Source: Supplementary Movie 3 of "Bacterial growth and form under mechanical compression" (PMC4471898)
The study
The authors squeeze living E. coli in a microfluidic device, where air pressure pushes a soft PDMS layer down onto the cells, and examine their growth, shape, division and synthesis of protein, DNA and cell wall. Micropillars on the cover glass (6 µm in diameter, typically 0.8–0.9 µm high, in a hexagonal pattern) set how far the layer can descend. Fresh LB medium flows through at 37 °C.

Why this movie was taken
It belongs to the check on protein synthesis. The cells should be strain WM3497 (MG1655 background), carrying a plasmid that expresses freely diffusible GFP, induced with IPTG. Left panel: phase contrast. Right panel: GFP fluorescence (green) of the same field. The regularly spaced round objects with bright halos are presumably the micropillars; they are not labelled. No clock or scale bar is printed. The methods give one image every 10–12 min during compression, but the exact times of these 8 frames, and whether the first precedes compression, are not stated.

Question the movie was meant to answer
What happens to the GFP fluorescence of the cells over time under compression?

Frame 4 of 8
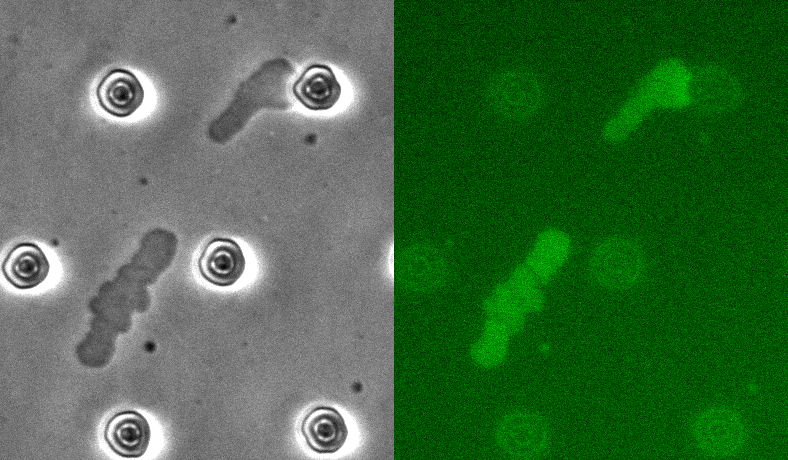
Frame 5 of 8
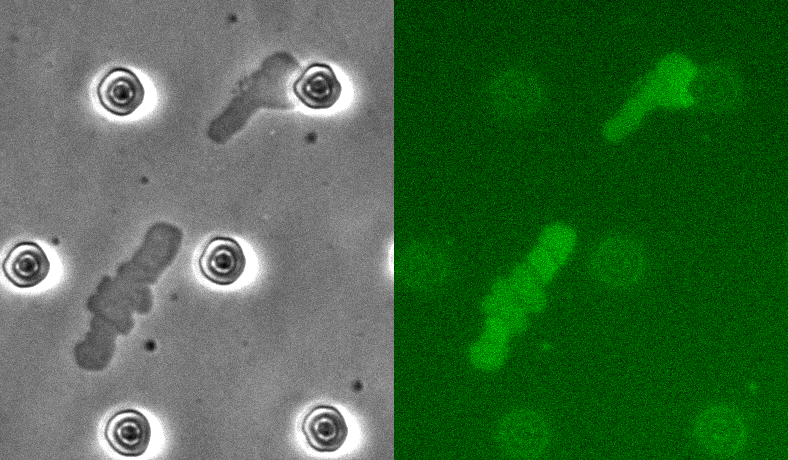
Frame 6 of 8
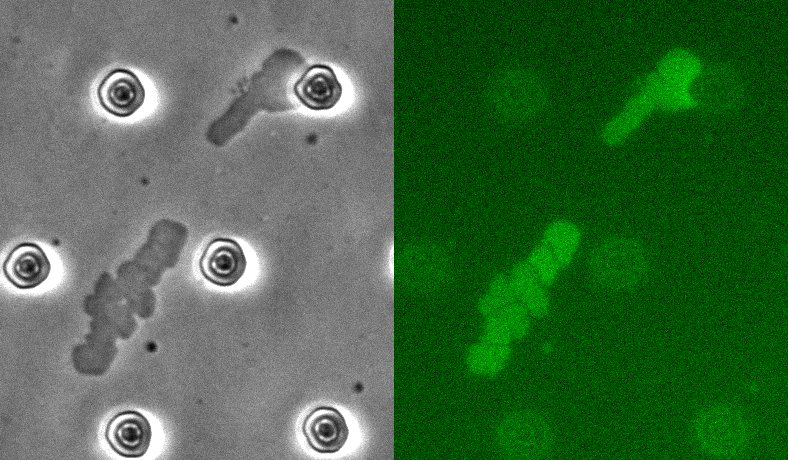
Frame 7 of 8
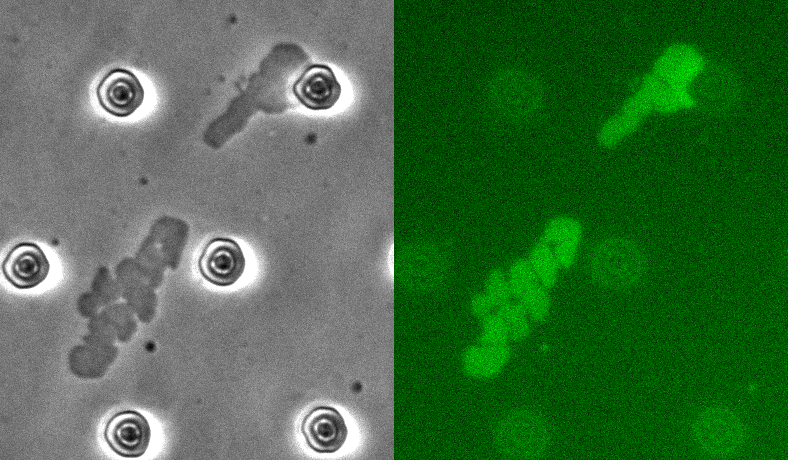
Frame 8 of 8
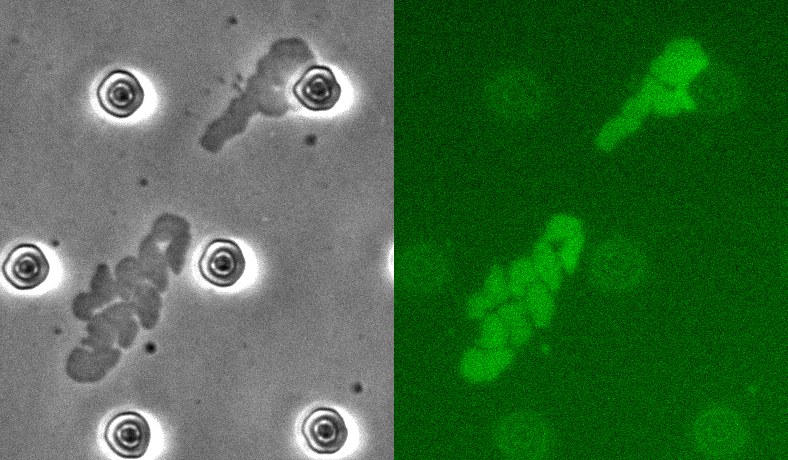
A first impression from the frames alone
Gaps open inside the cell outline, apparently where creases meet, rather than closing in only from the rim. Seen: a pale spot appears among the middle lobes in frame 6 and lengthens into a slit. A second spot below the upper end in frame 7 becomes a hole in frame 8, with the end lobe hooked around it. GFP drops locally in these gaps. The upper cell opens a similar pale gap in frame 8. Inference: when septa meet, their junction may be where daughter walls first peel apart, as turgid lobes round up. Rounding at a junction would leave a pocket even before the outer edges split. A vacuole, an enlarged periplasmic pocket or a local collapse of the cell could look the same.

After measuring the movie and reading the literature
Gaps appear deep inside clusters of flattened bacteria
In four groups of squashed E. coli, seven pale gaps appeared inside the cell mass, and at five of five measured sites the material between gap and edge still looked closed, but only two of seven gaps clearly sat where several daughters meet.

Squeezed E. coli spread into lobed pancakes, lay down septa in several directions and become a mosaic of daughters. Do the pale gaps seen late in this movie open inside that mosaic, where creases meet? The tests that would settle it, a medium tracer, a membrane marker and faster imaging, are not available in these data.

The gaps are real. In the lower cell one appears among the middle lobes in frame 6 and lengthens into a slit; another appears below the upper end in frame 7 and becomes a triangular hole. Phase at the two sites climbs to 176-200, against at most 127 inside the cell in frames 2-5, while GFP falls to 0.39 and 0.29 of nearby cytoplasm. Counting a weak upper-cell case and four in Movie 4, there are seven sites in four cell groups. At five of five sites profiled, the line to the rim still looked closed when the gap was first clear.

The likeliest cause is daughters parting along septa. The gaps lie on faint GFP-dark seams, the lobes keep their GFP, and the mass keeps growing, which argues against lysis; slit shape argues against vacuoles.

The 'where creases meet' part is weak. Only two of seven sites are clearly at such a junction. The upper hole is in two of four segmentations, and the test is partly circular because the hole itself helps draw the boundary. Most junctions have no hole. The upper-cell gap is a slit ending blindly against bright cytoplasm.

'Rather than closing in from the rim' is too strong. Clefts from rim notches deepen in the same cell. In Movie 4, seams that had opened look closed again later, one leaving an isolated bright spot. That is one of the first reader's own refuting signs, and it shows that a bright spot may be the widest remnant of a parted seam rather than its starting point. Movie 4 also changes abruptly between frames 5 and 6, so the order within that step is unseen. Movies 1 and 2 show no gaps but are too early or too little divided to count as controls.

The source reports septa and division under compression, not these gaps; Fig. 2F stops at 68 min, before they appear, and Fig. 3A shows pale lines without comment. In opened papers amidases split E. coli septa and S. aureus splits from the periphery. What remains new is a description of interior gaps in seven places. Interior-first separation is possible but not shown.

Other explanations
1. Geometry and optics (about 0.55; also gaps between daughters): the whole septum has parted too narrowly to resolve, and only the widest places show. For: rounded bodies leave triangular pores, as at the upper hole in frame 8; in Movie 4 left an isolated bright spot remains in frames 9-12 on a seam that was open in frame 7, so a spot need not be a starting point. Brightness above medium is ordinary halo. Against: GFP partly recovers between upper hole and rim, though blur could do this.

2. Periplasmic or trapped-fluid pocket in an unfinished septum (about 0.1). For: the blind slit in the upper cell. Against: the middle gap lengthens along a seam. Not testable without a marker.

3. Vacuole (about 0.03). Against: slit shape, position on seams.

4. Local lysis or collapse (about 0.04). For: lysis and blebs occur under compression (Fig. S7). Against: no whole lobe loses GFP; closed area 7205, 8244, 9752 px in frames 6-8.

5. Dust, focus or bleaching (0.01). Against: paired phase and GFP changes, repeat in Movie 4.

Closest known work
Nearest opened: the source, PMC4471898. Same cells, septation and division under compression; gaps visible in its images but not described. What is left as new is only the description of 7 interior gaps and their apparent closure from the rim at 5 of 5 measured sites.

PMC9519445 (opened, passages): E. coli inner membrane can close ahead of the outer, and amidases split septal wall for separation. Differs: rod cells, single septa; no interior gaps in the passages read.

PMC6760813 (opened, passages): S. aureus splitting starts at the peripheral wall, too early in clpX cells. Opposite direction, Gram-positive.

PMC12607732 (opened, passages): stress and hydrolysis in S. aureus scission, perforations in the peripheral ring. Similar mechanics, different start and organism.

Search openings only, not opened: PMC4601790 (Min in flattened E. coli), PMC5345879, PMC5533458, PMC12440217. Earlier squeezed-E. coli papers known from memory were not found in the open set and remain untested.

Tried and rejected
The automatic bright-blob count missed the frame 6 spot and the merged slits, so tracked sites were measured instead. The automatic Movie 4 segmentation failed; its masks took in background and its one hit is not used. Most minimum-cost paths in a check left the cell; only the first part, hole to nearest rim, is used. Upper-cell maxima in a check caught the pillar halo. Right-hand Movie 4 maxima in frames 4-5 lie outside the cell; absence of holes there in frame 5 is by eye. The junction test in a check is kept only as weak, partly circular evidence. The earlier wording that junctions are preferred is withdrawn.

